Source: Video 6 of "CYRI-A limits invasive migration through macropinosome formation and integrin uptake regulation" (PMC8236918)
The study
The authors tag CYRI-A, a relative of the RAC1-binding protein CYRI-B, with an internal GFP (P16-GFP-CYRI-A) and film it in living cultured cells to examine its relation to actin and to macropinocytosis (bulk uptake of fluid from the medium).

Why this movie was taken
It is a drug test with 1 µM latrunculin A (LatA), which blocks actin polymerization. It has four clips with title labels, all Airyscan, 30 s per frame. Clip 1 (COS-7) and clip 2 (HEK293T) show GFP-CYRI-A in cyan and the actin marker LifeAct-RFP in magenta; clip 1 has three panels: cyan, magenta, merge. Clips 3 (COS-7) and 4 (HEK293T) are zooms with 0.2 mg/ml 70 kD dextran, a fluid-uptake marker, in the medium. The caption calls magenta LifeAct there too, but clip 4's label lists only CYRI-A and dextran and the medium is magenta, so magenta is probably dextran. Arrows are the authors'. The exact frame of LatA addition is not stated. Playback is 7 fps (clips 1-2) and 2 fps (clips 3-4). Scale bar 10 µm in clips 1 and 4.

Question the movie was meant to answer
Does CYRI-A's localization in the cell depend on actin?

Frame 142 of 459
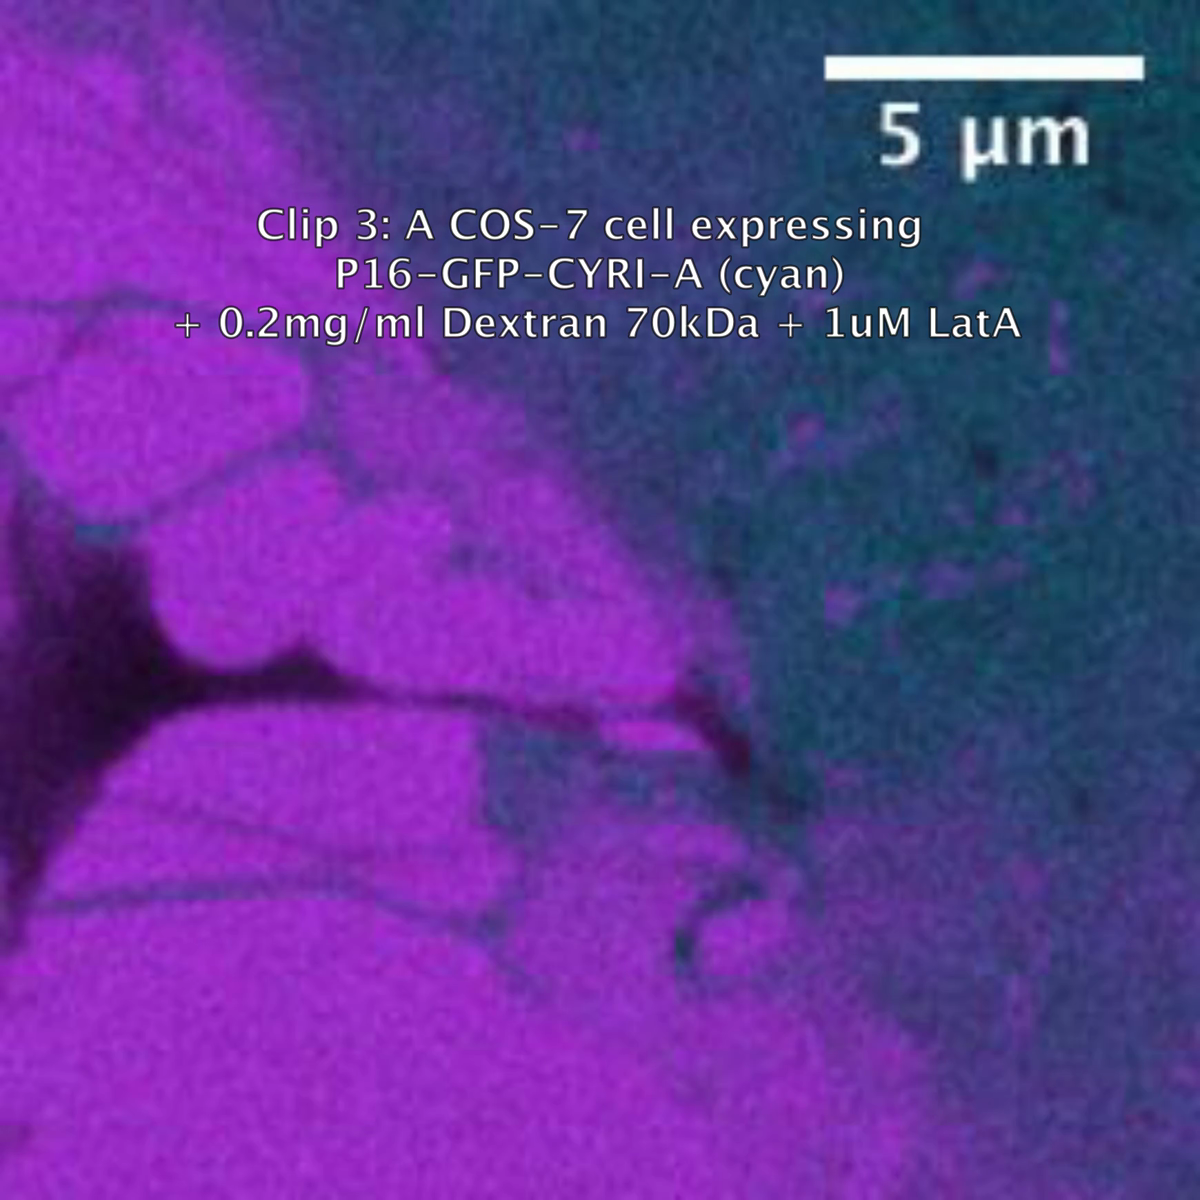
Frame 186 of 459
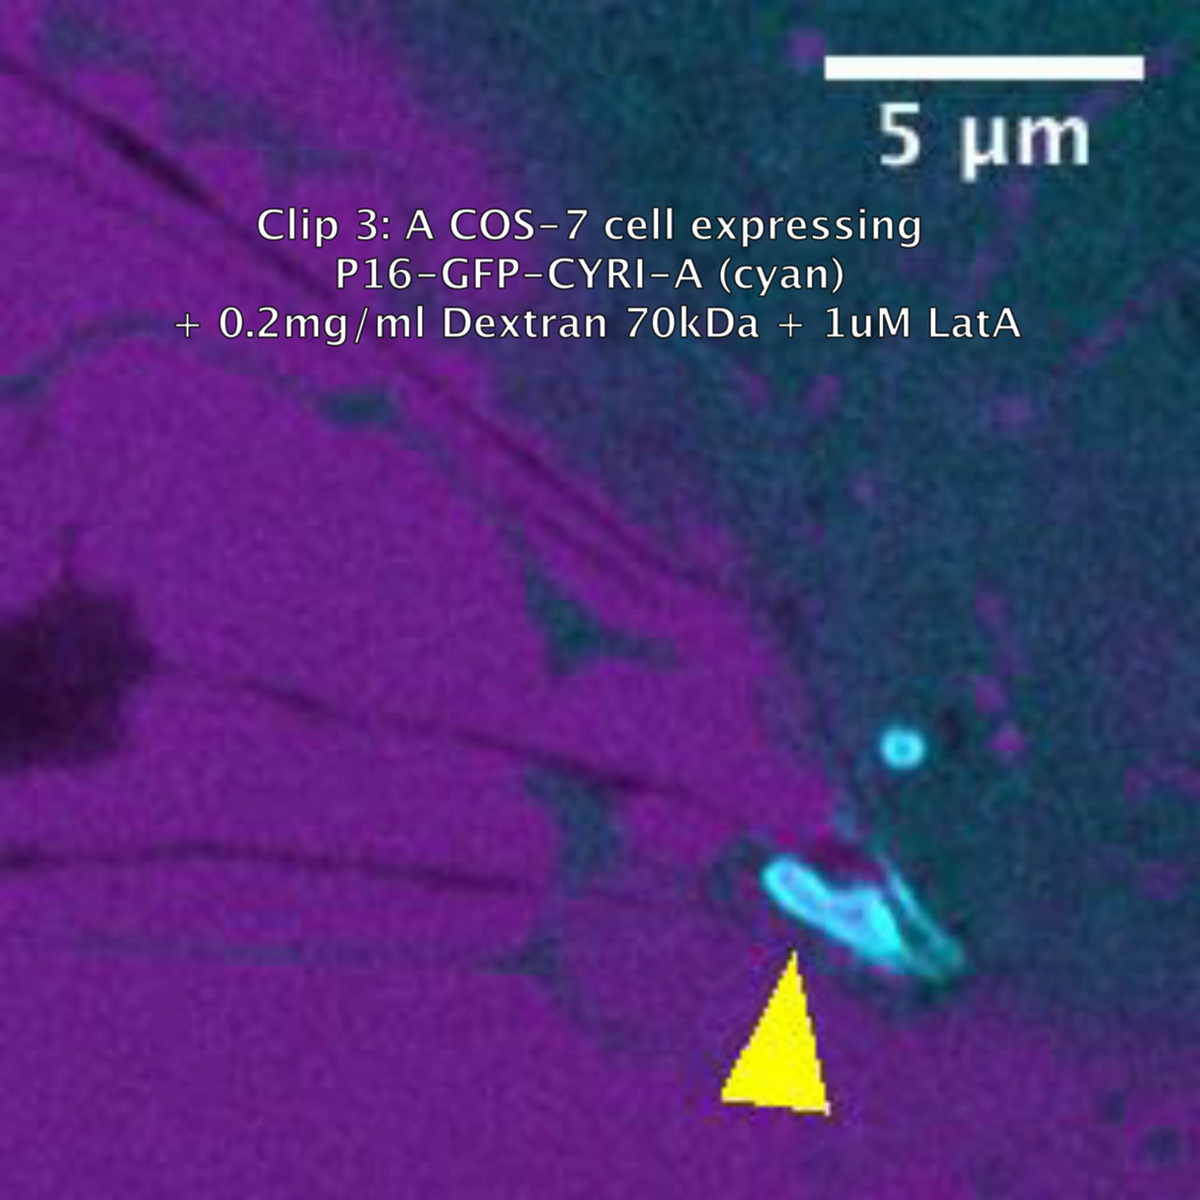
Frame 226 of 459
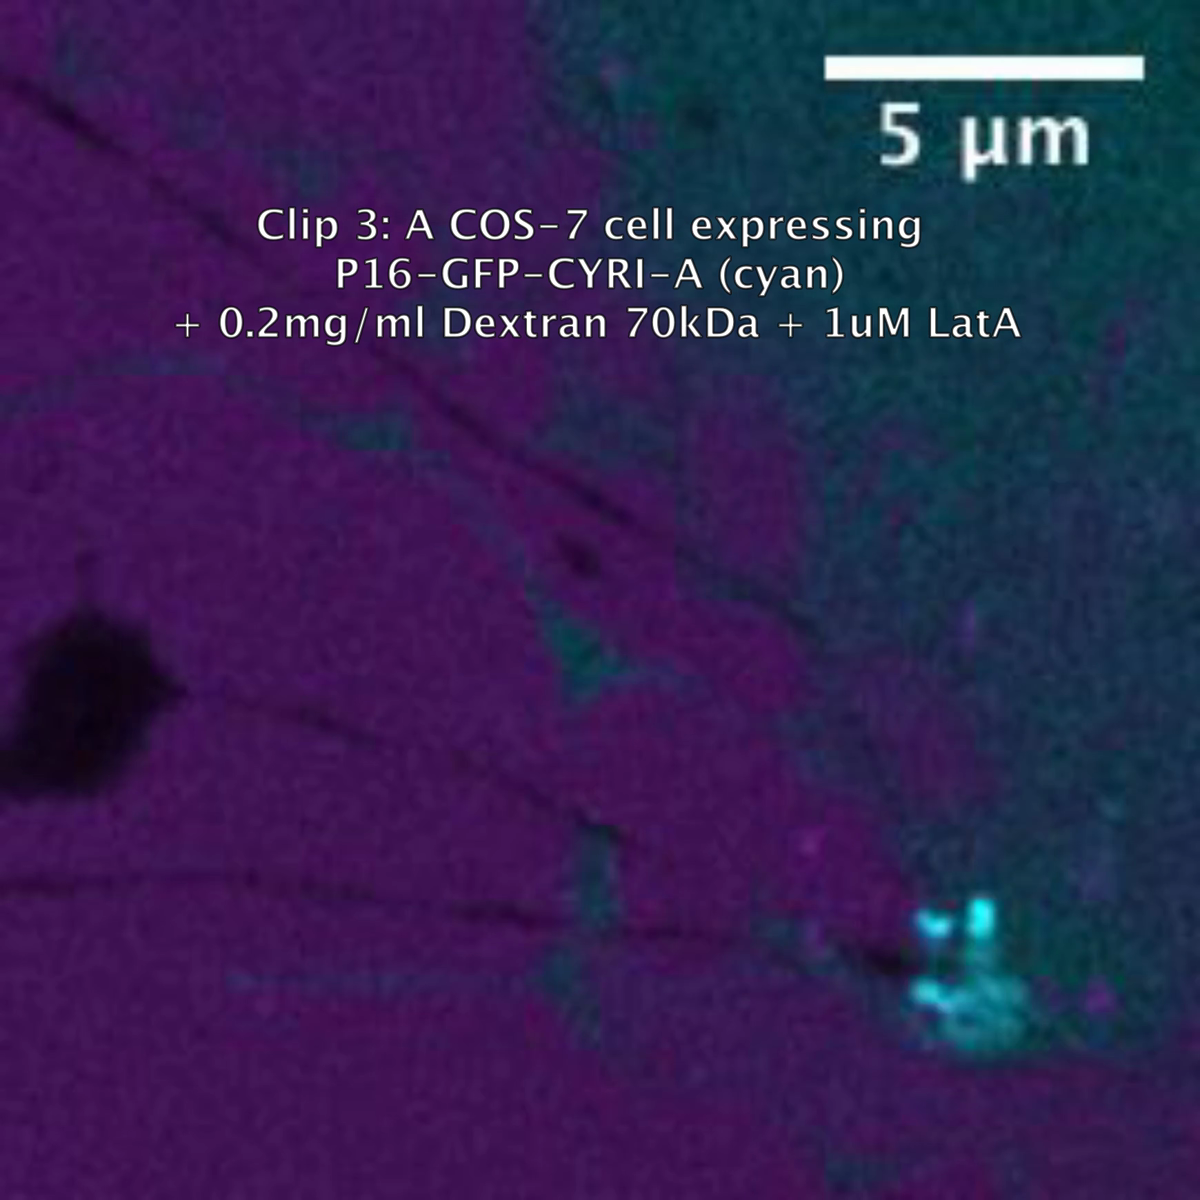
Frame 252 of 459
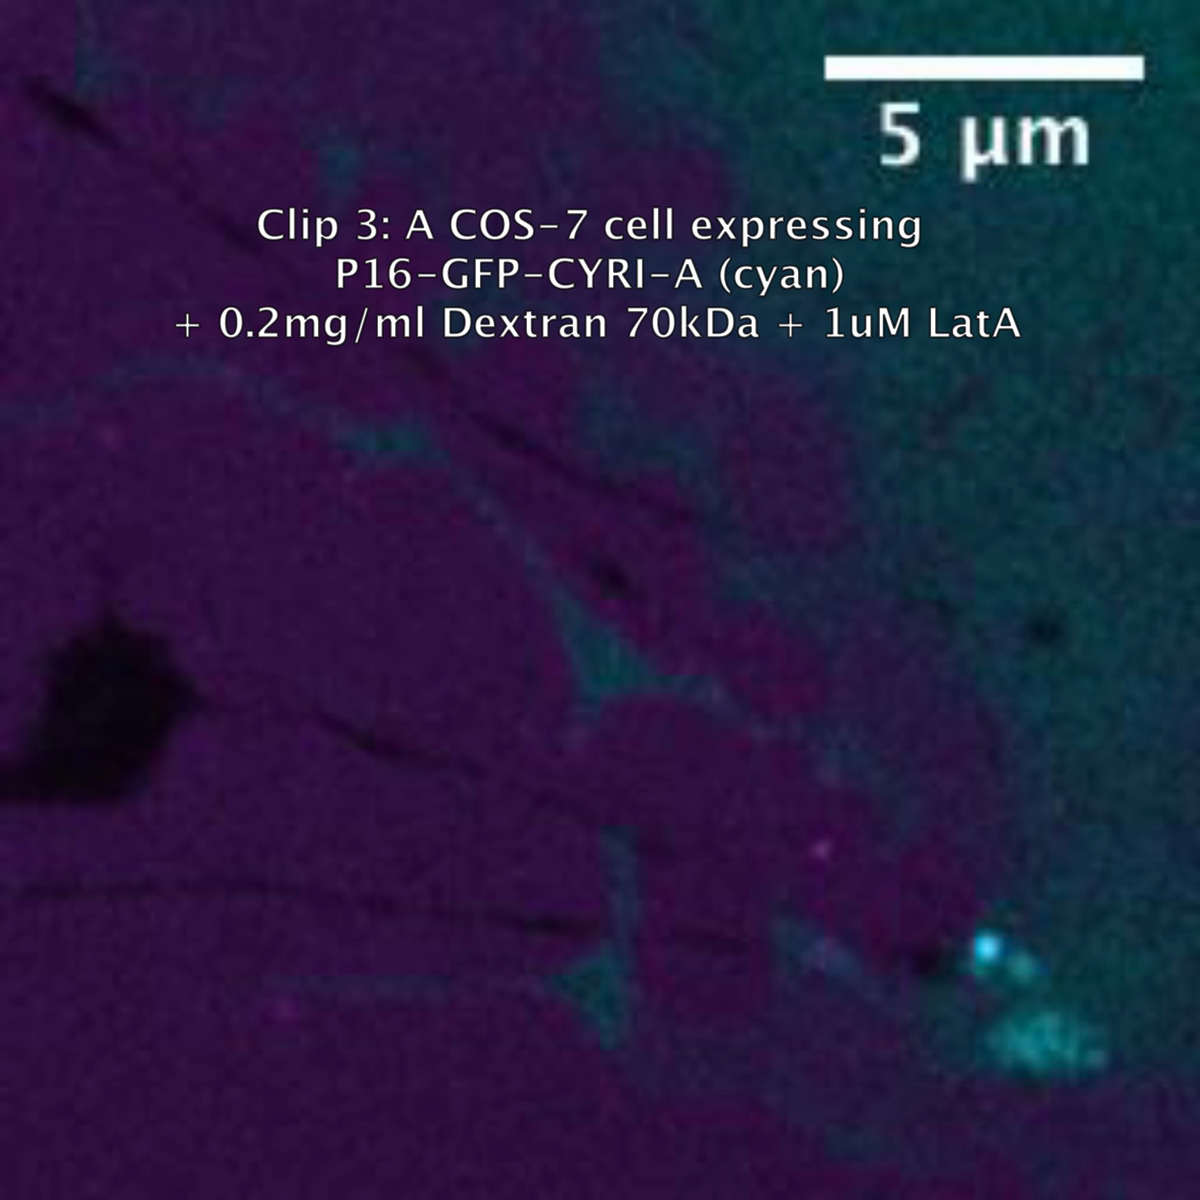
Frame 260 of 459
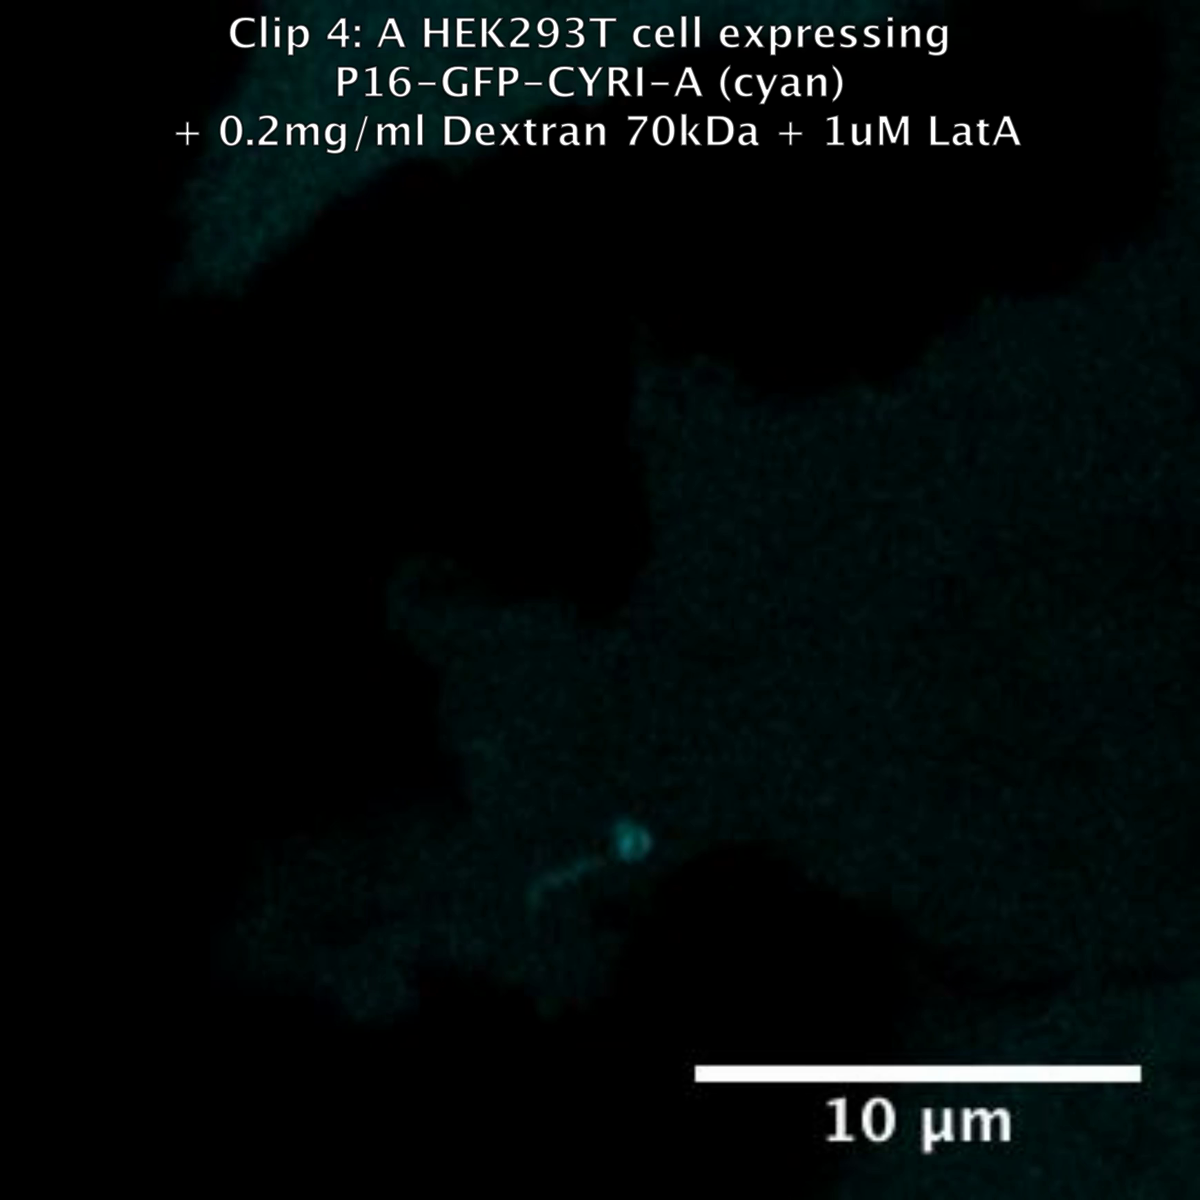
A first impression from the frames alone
CYRI-A recruitment hotspot fixed to one strained cell-cell contact during LatA collapse. Seen: after the margin collapses, nearly all strong CYRI-A coats (spots, an elongated compartment, loops, a tangle) form within a few micrometres of the neighbour's process tip. Other retraction strands and bays along the same edge stay unlabelled. The process stays attached throughout, and the hotspot follows it inward. Known: CYRI proteins bind active RAC1. Inference: a tethered, invaginated contact may create local RAC1 activity, membrane slack or adhesion-receptor uptake that recruits CYRI-A without new actin. The cell might also be engulfing part of the neighbour's tip (trans-endocytosis). General slack membrane does not easily explain why one contact is chosen.

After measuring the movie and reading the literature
Uptake protein clusters beside one attached neighbour
After a drug dissolved the actin skeleton, one cell (1 of the 4 drug-treated clips) formed all its strong visible CYRI-A-coated bodies beside a neighbour's thread; a second had a similar ring at a link to a neighbour but also coats elsewhere, and two did not show the pattern, so a special role for the contact is untested.

The decisive tests, comparing contact with free edge over many cells and marking membrane, RAC1 and adhesion, could not be run on this material, and the available count is 1 of 4 drug-treated clips with coats confined to a contact, 1 partial and 2 without.

CYRI-A binds active RAC1 and coats young macropinosomes. In clip 3 a COS-7 cell loses its margin after dextran and, by inference, latrunculin arrive at frame 119. An unlabelled neighbour, dark because it excludes dextran, already has a process lying in a slot in the cell.

The clustering in that one cell is real. No strong coat is seen until nine time points after addition; then coats appear beside the dark tip and are present at every later time point. All 84 detections fall within about 4.4 x 8.1 um of a 19 um field, well above noise, while other strands stay bare. Where the tip could be located, the coat centroid is 0.5-1.6 um from it.

The stronger wording fails. The original process seems to lose the hotspot around frames 193-207; a lower strand then ends in a dark lump there, and a third strand converges too. The coats move inward about twice as far as the dark tip. It is a meeting point of strands more than one fixed contact.

Clip 1 gives a partial repeat: a bright ring at an actin-rich spike pointing at a labelled neighbour, present from the first frame, lasting 40 frames and carried about 36 um as the edge retracts. But that cell later forms several coats along its opposite edge, and the HEK293T clips form coats on protrusions and inside. Without drug, V4 clip 2 holds a hotspot at one pole in 13 of 13 sampled frames. Contact is thus not required, though unlabelled neighbours are invisible in clips without dextran.

I favour macropinocytic cups and tubules recurring where membrane is gathered and bent inwards, as inference. Early coated bodies carry dextran signal, and the authors arrow them as dextran-containing. Against this, late coats show no dextran above the cell, membrane geometry was not measured, and the clip 1 ring far outlasts the reported 50-100 s. Contact-specific signalling is untested; engulfment of the neighbour is unlikely but not excluded.

The paper reports drug-resistant coats with shortened lifetime (Fig. 5 L-M); I found nothing on their position relative to neighbours. The nearest outside result is pinning of PIP3 waves at a curved contact perimeter in latrunculin-treated Dictyostelium. This is a modest lead.

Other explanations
(1) Contact-specific signal (adhesion receptors/RAC1/PI3K), about 20%. For: other strands in the field are bare; the clip 1 ring sits at a neighbour link before margin collapse and persists about 20 min. Against: clip 1 forms several coats along its upper edge at frames 36-40 (e.g. (141,64), (109,73), (203,33), (220,75), peaks 71-120) with no neighbour visible; clips 2 and 4 form coats on protrusions and inside. No marker tests it.
(2) Selection/chance, about 20%. For: one cropped cell. Against: tight clustering within the crop.
(3) Engulfment of the neighbour's tip, about 4%. For: late tangle cores are low in red, so a fragment is not strictly excluded. Against: the dark tip lies beside, not visibly inside, the coats; early bodies carry dextran signal; VE-cadherin trans-endocytosis needs actomyosin.
(4) Focus/thickness artefact as sole cause, about 1%. Against: hollow rings and tubules with peaks to 201. But focus may hide coats elsewhere.

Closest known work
Nearest: PMC8236918 (opened, passages; source): same coats under LatA, same bodies arrowed. Left as new: only their clustering beside a neighbour's strand in 1 cell, and a long-lived ring at a neighbour link in a second.
PMC8479871 (opened, passages): in latrunculin-treated Dictyostelium, PIP3 waves are guided and pinned at the curved perimeter of substrate contact; same idea of actin-independent site choice by geometry; differs in organism, substrate rather than cell contact, and PIP3 rather than CYRI-A.
PMC11542918 (opened, passages): actin depolymerization gives macropinocytosis-like uptake by inward invagination in suspended epithelial cells; no CYRI or contact hotspot in passages read.
PMC3946293 (opened, passages): VE-cadherin trans-endocytosis (also in COS-7) needs Rac1 and actomyosin and is separate from macropinocytosis.
PMC10212538 (opened, passages): CYRI review; suggests CYRI buffers RAC1 ruffling induced by contact with pathogens or particles; no cell-contact hotspot in passages read.
PMC11219039 (opened; no match for the searched words).
PMC6781437 (Eph/ephrin trogocytosis) and PMC10499897 (Snx33 at inward curvature): search result only, not opened.

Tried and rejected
A low threshold (18) gave extra 'coats' that proved to be static cell residue and margin edge. A first detector mistook title text for coats. Darkest-pixel tip tracking failed in frames 183-207. Automatic detection in clip 4 is contaminated by dextran leaking into green, so clip 4, like clip 2, is judged by eye. In V3 clip 1 the detector also picked up the scale bar. Repeated frames are duplicates of time points, not extra data. Test for neighbour engulfment by low red signal inside coats was inconclusive.

